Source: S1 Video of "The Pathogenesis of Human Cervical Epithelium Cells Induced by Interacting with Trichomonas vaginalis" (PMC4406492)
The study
The authors adapt the flagellated protozoan parasite Trichomonas vaginalis (strain ATCC 30236) and the human cervical epithelial cell line Z172 to one shared medium (DMEM:YI-S, 2:1, with 2% haemoglobin), culture them together, and examine morphology and gene expression in both partners.

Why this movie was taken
It is one of a set of time-lapse recordings of live Z172 cells with living parasites, used to follow the form of individual host cells. The set pairs Nomarski (differential interference contrast) movies with GFP-actin fluorescence movies; this one is Nomarski only, a single grey panel with no fluorescent marker shown. The paper describes transfecting Z172 cells with pAcGFP1-Actin for its imaging and using 10 parasites per Z172 cell; that both apply to this file is likely but not stated in its caption. The frames carry no labels, clock or scale bar, and nothing marks which objects are parasites. The frame interval of the movie is not stated (the still figures use one image every 30 min; the paper assesses morphology after 10 h of co-culture). Many frames are repeats.

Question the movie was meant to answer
What, if anything, happens to the shape, surface and contacts of Z172 cells while they are cultured with T. vaginalis?

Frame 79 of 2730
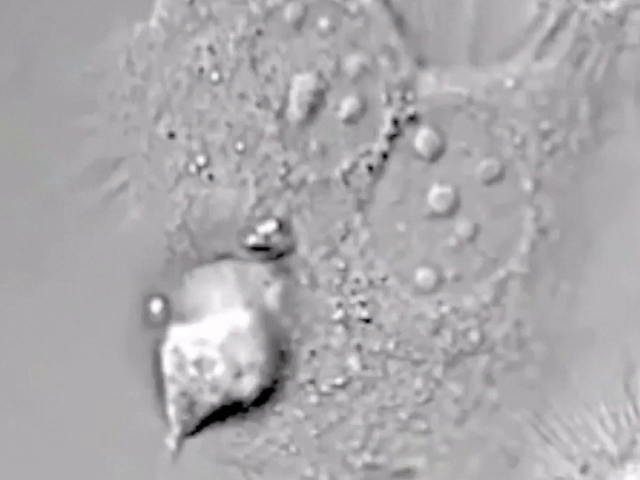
Two Z172 cervical epithelial cells lie flattened on the substrate, with the edges of neighbouring cells nearby. Cells like these hold their shape by balancing actomyosin tension against adhesion to the substrate and to each other. The co-culture tests whether that balance survives *T. vaginalis*, which in other work attaches to epithelium through surface adhesins and lipoglycan, can change from pear-shaped to amoeboid on contact, and damages host cells with secreted proteases and pore-forming proteins.

For now both host cells look well spread and intact. Each has a broad, smooth nucleus holding several rounded nucleoli, which suggests active ribosome production, and the cytoplasm around it is packed with granules, probably mitochondria, vesicles and refractile lipid droplets. Some of these line up between the two nuclei, near where the cells meet or overlap. Fine ridges in the thin margins are probably actin-supported folds or fibres, and I see no blebbing or general rounding.

Against the host cells sits a thick, refractile, teardrop-shaped body, somewhat smaller than a host nucleus, with a granular interior, a smoother part facing the epithelium and a pointed far end. It is probably a trichomonad, the point perhaps being its axostyle tip, but no flagella are resolved, and a rounded or dying host cell remains possible. Whether it is attached or merely resting there cannot be told from one frame.

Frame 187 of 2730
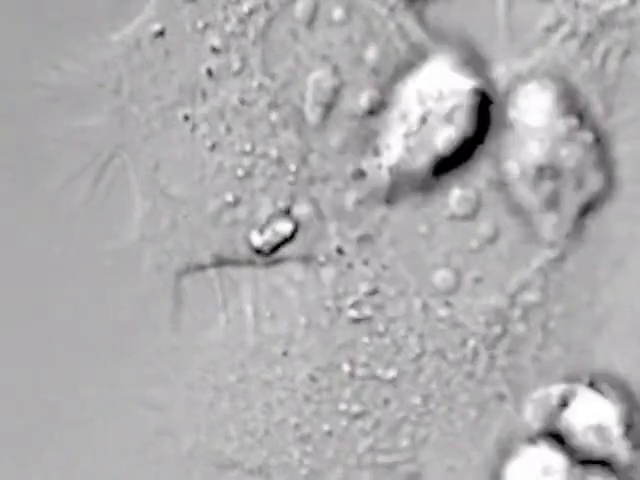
The refractile bodies behave as motile, deformable cells, which makes *T. vaginalis* more likely and a dying host cell less likely. The teardrop one had drawn in its point and rounded up, stayed for some time beside the host cells, shifted slightly, then left. Contact there was therefore reversible. Others meanwhile arrived: two now press together by the neighbouring cell, one sits over the junction between the two nuclei, and another lies flatter beside it with its granules visible, perhaps spreading against the epithelium. Whether the one at the junction is the departed cell cannot be told.

Where the parasite sat, a thin, angular line with fine strands at right angles shows, first seen while the parasite was still there. It is the free edge of the upper Z172 cell, and the strands are probably retraction fibres: in the paired GFP-actin movie of this field, the line borders a notch with little host signal between the two cells. That notch is already present when the parasite sits in it at the opening, so the parasite occupied an existing gap and need not have made it. A small refractile particle stayed behind, so it was probably stuck to the host. The Z172 cells remain spread, with nucleoli intact where visible and no blebs.

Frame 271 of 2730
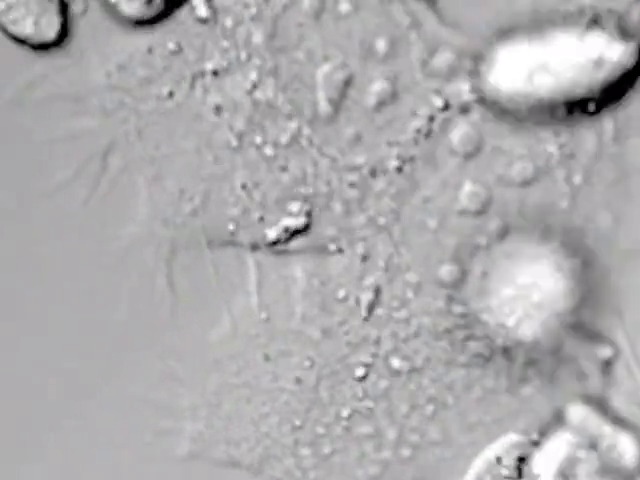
The parasites are still probing the epithelium, with short contacts and large changes of shape. Their microtubular axostyle and actin-rich cortex probably allow this bending, while flagella, not resolved here, would drive them between sites. The flatter body beside the junction rounds up, another stretches out there, and both positions empty before a pointed cell returns, so I would now drop my guess of spreading onto the host. The junction stays occupied longer, but whether by one parasite cannot be told. By the neighbouring cell, one body fans out a thin, lobed margin that may be an amoeboid form.

The Z172 cells tolerate this so far. As parasites move off, the same nucleoli and lined-up granules reappear, without blebs or retraction. A blurred parasite, above the focal plane, passes over the refractile particle without carrying it off; the particle, now lobed, must be firmly bound or internalised. The upper cell's edge beside the gap fades at its corner and shifts slightly, while the strands crossing the gap remain, suggesting ordinary actomyosin remodelling of the margin.

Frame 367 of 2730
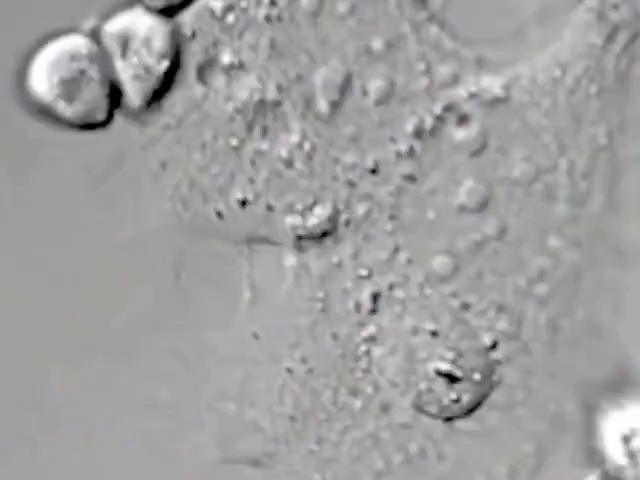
The upper Z172 cell begins to form vacuoles while parasites settle nearby. In its cytoplasm, between the nucleus and the ridged margin, a round, granule-edged patch appears faintly and then shows as a clear compartment, with a smaller one beside it closer to the margin. These are probably swelling endosomes or macropinosomes; membrane damage or culture stress could start them too. Host nucleoli remain in place and no blebs show.

The last step is abrupt, and the paired GFP-actin movie jumps at the same point, so there is probably a break in recording or a refocus. Fading of the margin ridges and the shortened edge beside the gap at that step are therefore not good evidence of withdrawal.

The junction is now clear, ending its long occupation, and parasites passing overhead do not stop. Beside the ridged margin, however, one stays for a long spell and is then seen pressed against another, probably attached or aggregating.

A flat, rimmed, granular body has newly appeared in the lower cell's territory. The host's GFP-actin signal is weaker there, so it is probably an amoeboid parasite that displaces host cytoplasm, perhaps from beneath.

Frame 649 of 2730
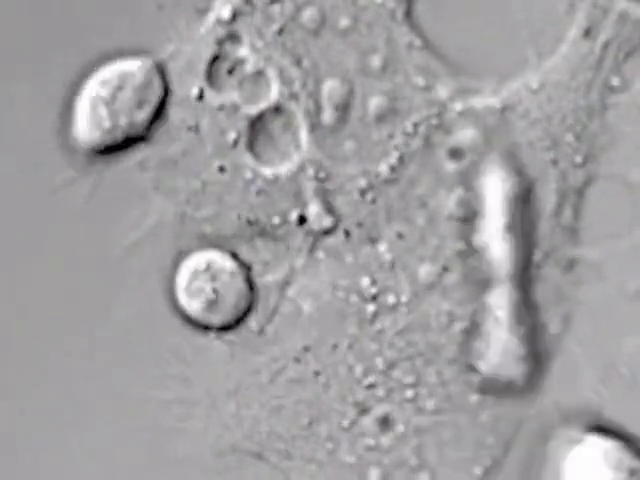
A parasite crosses the territory of the lower Z172 cell and comes out in the gap between the two hosts. Flat and granular, it slides from the lower cytoplasm past the nucleus, pushes a thin, smooth lobe beyond the host edge and rounds up in the gap. In the paired GFP-actin movie, a patch where host signal falls by about a third to nearly a half travels with it, so the parasite displaces host cytoplasm. Crawling between cell and substrate is likeliest, though a deep groove in the upper surface could look similar. In other work, adherent *T. vaginalis* flatten into disks and crawl with pseudopods (PMC10434240).

The upper cell's vacuoles enlarge: one swells first, then smaller ones beside it sharpen. Their shading is opposite to that of the dense nucleoli, and the largest comes to exclude GFP-actin, so they are probably fluid-filled, perhaps swollen endosomes or macropinosomes. Pore-forming proteins could cause this, as could culture stress.

The lower cell's opposite margin draws inward with thin strands beyond it, consistent with actomyosin pulling against remaining adhesions. Ridges persist at the upper cell's margin, where the parasite cluster is down to one cell.

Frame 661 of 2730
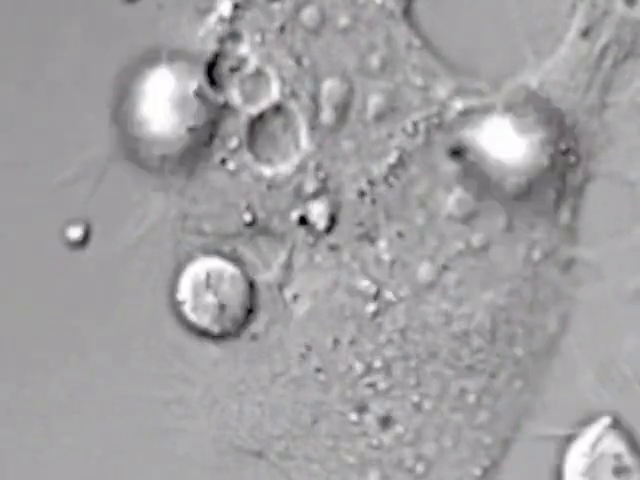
The parasites continue to reposition while the epithelium changes little. The one beside the vacuoles draws out a point away from the host, its blunt end facing the epithelium, then lifts above focus as a rounded body closer to the vacuoles. A small refractile bead appears on the side it left. It may be a shed vesicle or a remnant of an adhesion, but passing debris is equally possible. Near the junction, the dumbbell-shaped body shortens from its lower end into one compact body, so it was probably one stretched parasite contracting, which shows how freely this cell can bend and lengthen.

The parasite that came out in the gap between the hosts stays round and almost stationary, consistent with attachment to host edge or substrate. Beside it, the upper cell's edge becomes fainter at its outer end, probably through local tension release or membrane remodelling. The vacuoles do not noticeably enlarge, and granular cytoplasm exposed as the long body contracts looks intact, so these contacts cause no immediate lysis.

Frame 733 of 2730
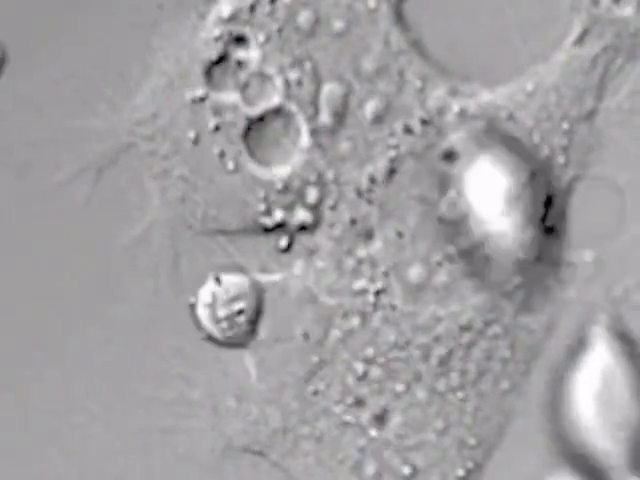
The parasite in the gap is now probably anchored rather than merely resting there. It pays out a thin strand that reaches the bound particle at the upper host's edge, flattens into a teardrop along it, then rounds up slightly smaller, with a second strand on its far side. These may be parasite extensions or host membrane tethers; the strand has no clear counterpart in the paired GFP-actin movie, which slightly favours a parasite extension, though a thin host tether might be too dim. Either fits attachment that survives a change of shape, unlike the brief visits elsewhere.

At the strand's host end, the single refractile particle gives way to a cluster of small beads. The host may be gathering vesicles or breaking down internalised material there, or the particle may be fragmenting on the surface, perhaps under the pull of the strand.

When the parasite over the nucleus leaves, the nuclear outline and nucleoli are intact; another soon arrives. The vacuoles remain stable, though the lower cell's granules look somewhat coarser, possibly early stress or a focus difference. The isolated bead vanishes as its neighbouring parasite leaves, so it was not firmly fixed.

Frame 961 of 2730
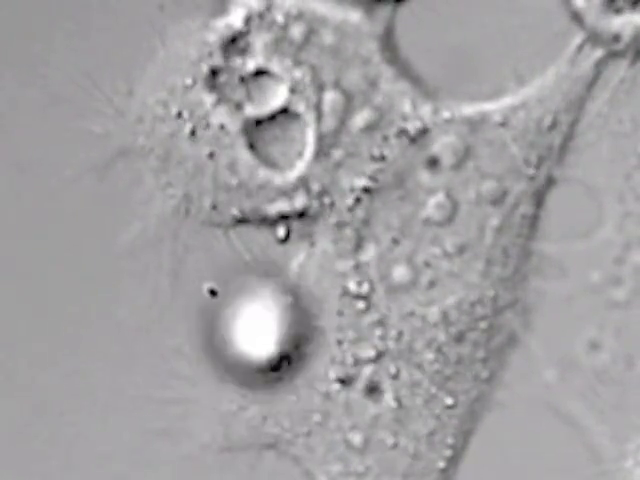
The long-attached parasite lets go: it held on for some time, but reversibly. It loses contact with the strand toward the host, extends a thin flap toward the lower cell, draws out a point and moves along the margin, then lifts above focus; finally a parasite, perhaps the same one, hovers near the old site. A tiny dark speck stays fixed throughout, visible through the parasite and then exposed. It may be an adhesion remnant or unrelated debris.

The lower Z172 cell meanwhile pulls in. Beside the vacated site its edge is smooth, with granules farther inward, and its opposite margin becomes straighter and thicker and shifts inward, leaving short spikes, probably retraction fibres. In the paired GFP-actin movie the host-covered area falls by about a tenth over this interval. This suggests actomyosin contraction against remaining adhesions; whether parasites or normal motility drive it is unproven.

In the upper cell, the beads compact along its free edge, and the largest vacuole enlarges while it deforms against its neighbours and becomes less round, so fluid is still entering. After the parasite over the lower cell leaves, the nucleoli remain intact.

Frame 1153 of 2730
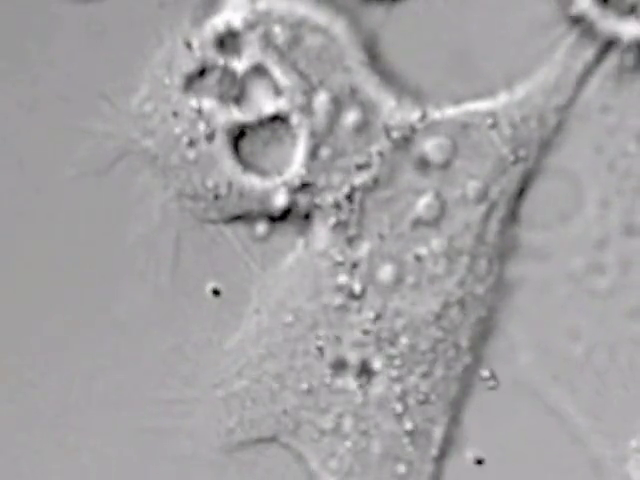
Both Z172 cells are now shifting toward the upper cell's ridged margin as the far edge of the lower cell retracts. Nucleoli and the largest vacuole move that way together by similar distances, the retracting edge moves about twice as far, and the fixed speck barely moves, so this is not simply stage drift. The concave gap at the top bites deeper into the upper cell. Actomyosin contraction behind, with adhesion holding in front, probably drives this. It could be ordinary migration or partial retraction.

The hovering parasite elongates, moves away and is gone early on, and none returns to that site. The gap beside it persists with its thin strands, so parasite presence there is not needed to keep those edges apart.

The largest vacuole stays similar in size but becomes rounder, while the small compartments above it open and sharpen, suggesting continued fluid accumulation or fusion. Nucleoli remain distinct and no blebs appear, arguing against lysis. The speck now lies clearly on bare substrate, and similar ones appear beyond the opposite edge, so debris is likelier than an adhesion remnant.

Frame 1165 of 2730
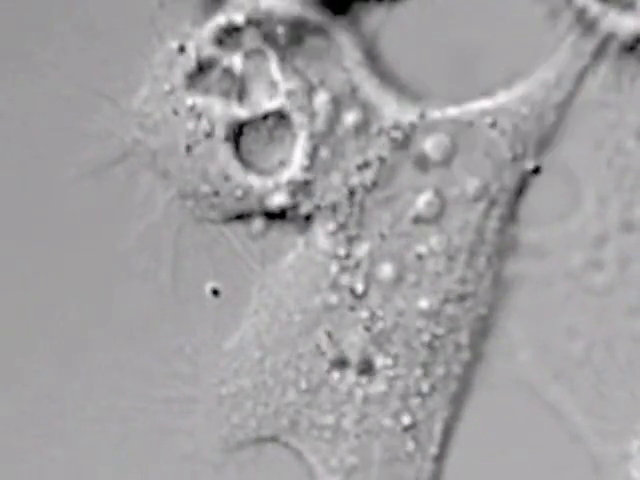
A parasite makes a brief visit to the arm linking the Z172 cell to its neighbour, and the arm survives it. A large rounded body, probably a trichomonad above the focal plane, covers the concave edge and part of the arm, then is gone. The same curved rim, nearby nucleoli and granules reappear, with no tear or bleb. The rim's persistence suggests that actomyosin tension, held by adhesions at either end, outlasts so short a contact, if they touched at all.

The largest vacuole hardly changes, but the compartments above it do: one lengthens and clear hollows become more distinct near the upper margin. Fluid entry, fusion or deformation could explain this, though a dark body at that edge may add shading.

A bead now sits on the arm's outer margin, perhaps caught there. Similar specks beyond this edge change position between frames, so they are probably drifting, and my comparison with the fixed speck was weak evidence that it is debris.

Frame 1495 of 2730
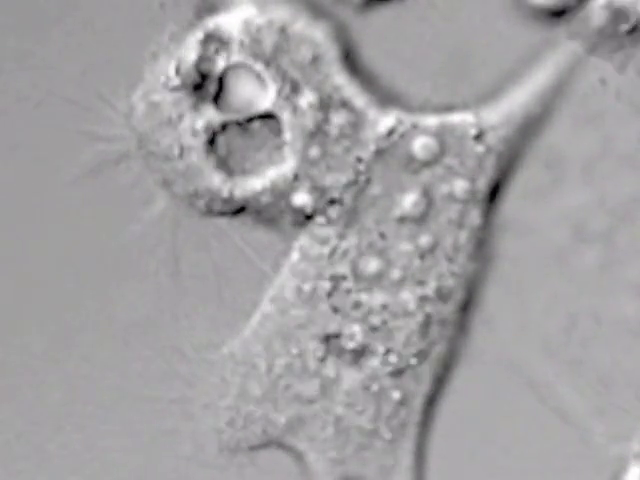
The upper, vacuolated Z172 cell is rounding up as its thin margin withdraws, leaving fine radiating spikes that are probably retraction fibres. Actomyosin tension also straightens and thickens the lower cell's outer edge, and narrows its arm to the neighbour into a taut cord, still held at its far end.

The largest vacuole grows modestly and dents inward where a second compartment presses on it, then becomes angular, so its membrane is compliant. The second rounds up while small compartments beside it crumple and hollows near the upper margin vanish, suggesting fusion or emptying. Parasites make only brief visits: one swims into the gap, one passes over the contact between the cells, one meets the spiked margin and one the lower cell's outer edge. The denting precedes the last three, and no tear follows.

The beads now form a clearer line ending at a notch on either side, matched by a bright line in the paired GFP-actin movie, so it marks the cell–cell contact; round bodies beside the vacuole are probably the upper cell's nucleoli. The fixed speck disappears late, so it was only loosely bound.

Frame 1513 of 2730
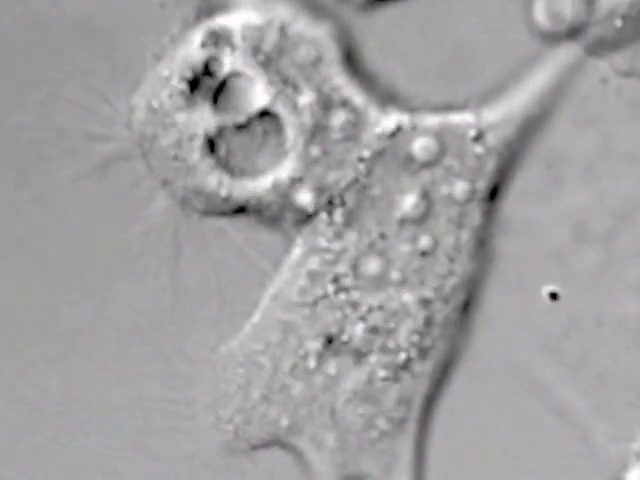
The vacuolated Z172 cell is redistributing fluid and membrane among its compartments while its outline stays almost fixed. The largest vacuole loses its angular corners and rounds off below, while the one pressing into it shrinks slightly and draws to a blunt point on the side toward the cell contact. Their shared wall bows and kinks but does not break, so the two have stayed separate so far; surface tension, cytoplasmic pressure and perhaps small fluid transfers could produce these shapes. Small compartments above them become distinct again, so their earlier crumpling was not simply permanent emptying.

The beaded line now runs thinner and more continuously between the two notches, and round nucleolus-like bodies persist on both sides, as expected of two cells still joined at a contact. Retraction fibres hold their places, and granules in the lower cell only shuffle. At the far end of the taut arm the neighbouring cell's margin is restless: a rounded body swells there as the neighbour's GFP-actin signal broadens in the paired movie. It may be a host bleb or ruffle, although a parasite settling there remains possible. The arm does not give way.

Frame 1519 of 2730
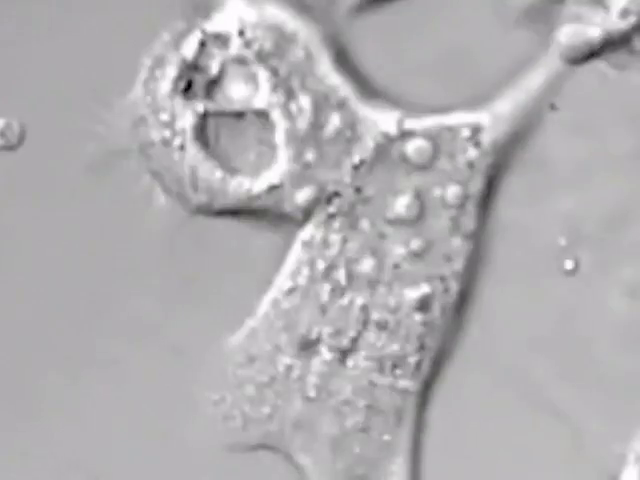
The two large vacuoles in the upper Z172 cell lie against each other with a nearly flat shared wall, as expected if pressure on both sides has evened out and tension pulls the membrane taut. They remain separate, and the larger stays similar in size, so I see no fusion or rupture. The smaller one shows a bright centre, perhaps enclosed material or only a different optical level through it.

The change comes in one step, and the paired GFP-actin movie jumps at the same frame, so there is probably a break in recording or a refocus, and how fast the wall flattened is unknown. Substrate-level retraction fibres fade as granules sharpen, so focus has probably moved upward. Fibre loss, coarser granules and the splitting of the beaded line into clusters are therefore uncertain. Bright GFP-actin bands now lie along the cell contact, the upper cell's lower edge and the lower cell's outer edge, consistent with cortical tension and a persisting junction.

At the taut arm's far end an elongated lobe replaces the rounded body. It carries host GFP-actin, so it is a protrusion or bleb of the neighbouring cell, not a parasite; the arm still holds.

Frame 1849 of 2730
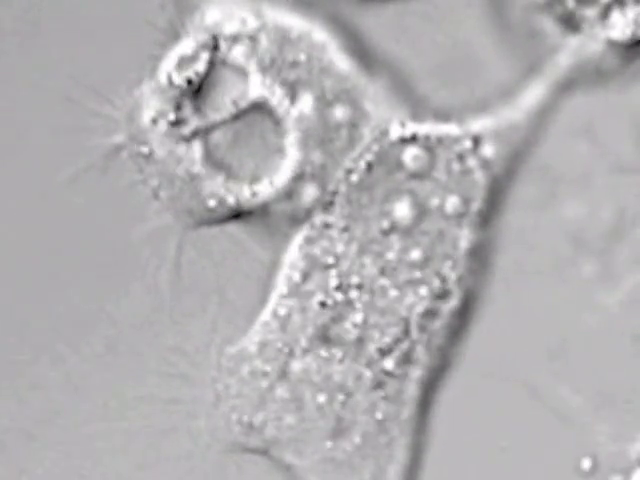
The two Z172 cells hold together while the upper one keeps its vacuoles under changing tension. The shared vacuole wall leaves its flat state, tilts, bends into an S and then straightens along a slant without breaking. Small shifts in pressure or in the surrounding cortex probably drive this; the largest compartment widens only slightly, so fluid uptake seems nearly balanced. The smaller vacuole's bright centre soon fades, making lasting enclosed material less likely. Beside it, the small compartments end up as an oval, granular, rimmed body, perhaps a regrouped vacuole with contents.

The beaded line is nearly continuous again from notch to notch, and the paired movie keeps a band of GFP-actin along it, so the cell contact persists. Retraction fibres also reappear, and the lower cell's granules look finer, weakening the case for stress there.

The taut arm thins and curves but holds to a granular neighbour. No parasite clearly rests on either cell body, so close contact is not needed to maintain the vacuoles.

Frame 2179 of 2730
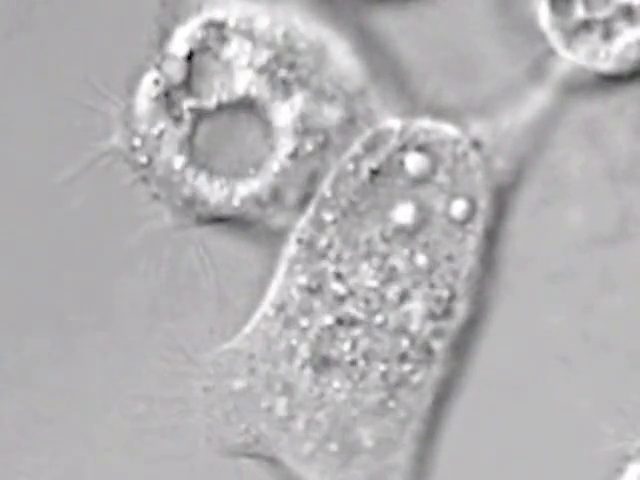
The upper Z172 cell keeps vacuolating and the two cells round away from each other as cortical tension gains on contact and spreading. The beaded contact gives way to a smooth rim around the lower cell's domed end, which carries a continuous GFP-actin cortex in the paired movie. The junction is probably rounding or peeling apart, though the cells still touch or overlap and I see no open gap. The neighbour at the arm's far end contracts into a rounded, compartment-filled body, while the arm turns faint, perhaps thinning or lifting out of focus.

The largest vacuole widens by about a tenth, with granular cytoplasm crowding around it, so fluid is still entering, while the smaller one loses clear space. The upper cell's nucleolus-like bodies fade, so its nuclear integrity can no longer be confirmed. The lower cell keeps three rounder, more distinct nucleoli.

Midway, a parasite reaches toward the lower cell's outer edge, first with a fine pointed tip, then with a broad, lobed amoeboid front, stays while the rim is smoothing and withdraws; a pointed one returns briefly. Fluorescent particles accompany it in the paired movie, perhaps swallowed or clinging host fragments, or autofluorescence. No tear follows.

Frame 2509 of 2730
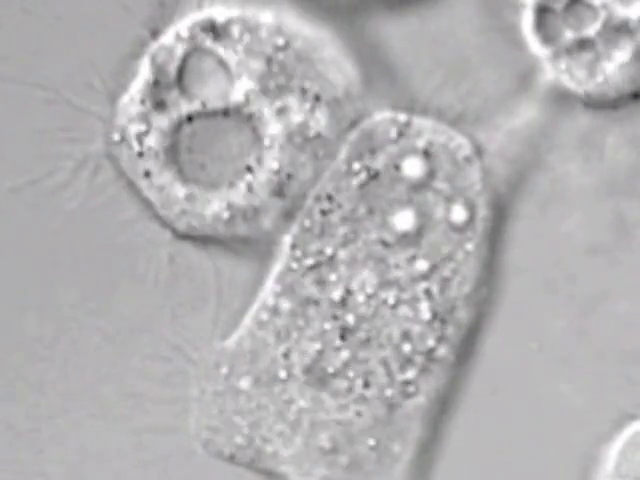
The Z172 cells are adjusting their spread rather than steadily rounding up. The lower cell fills in the notch in its bottom margin with a thin, finely granular lobe, probably pushed out by actin assembly and held by new adhesions. A refractile parasite, mostly above focus, comes and goes at that lobe and for a moment points a tapered, beaded tip at its edge; later another noses against the opposite edge. Each contact is brief, and the lobe continues to fill out. The cell's three nucleoli hold their places.

The vacuolated cell shifts slightly toward its fibre-bearing side, and the edge between adhesion points becomes straighter, with a sharper corner. Long fibres there suggest anchorage under tension, but the cells still touch or overlap.

Its smaller vacuole clears early and becomes smoothly rimmed; refilling or a focus change could explain this. The largest is, if anything, a little wider. The two remain unfused, with a broader cytoplasmic band between them by the end. The rounded neighbour moves closer along the arm, which still holds. I see no blebs or rupture in the two main cells.

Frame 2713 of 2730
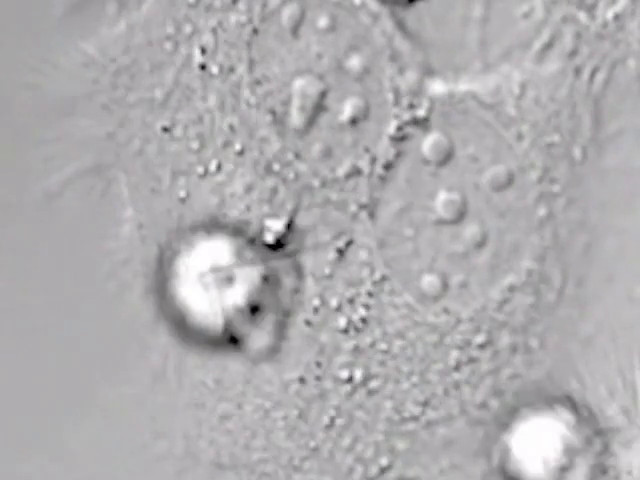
The two Z172 cells end the recording still in contact, with a slow, one-sided adjustment of spread. The lower cell pushes its thin bottom lobe slightly outward, probably by actin assembly, and its edge beside the gap becomes more irregular. Its granules shuffle around stationary nucleoli. The upper cell's two vacuoles flex slightly but stay separate and similar in size. The arm holds, and I see no blebs or rupture in these cells.

The flat, widely spread cells in the current frame are not a recovery. The movie has jumped back to its beginning: the frames after the break match the opening ones almost exactly, parasite included, while the paired GFP-actin movie runs on without a replay and still shows both cells drawn in. The same three nucleoli identify the lower cell at start and end.

Against that opening state, both cells had drawn in, but only the upper clearly rounded and vacuolated, so the response was uneven. Without a parasite-free control, parasite damage cannot be separated from culture or imaging stress.

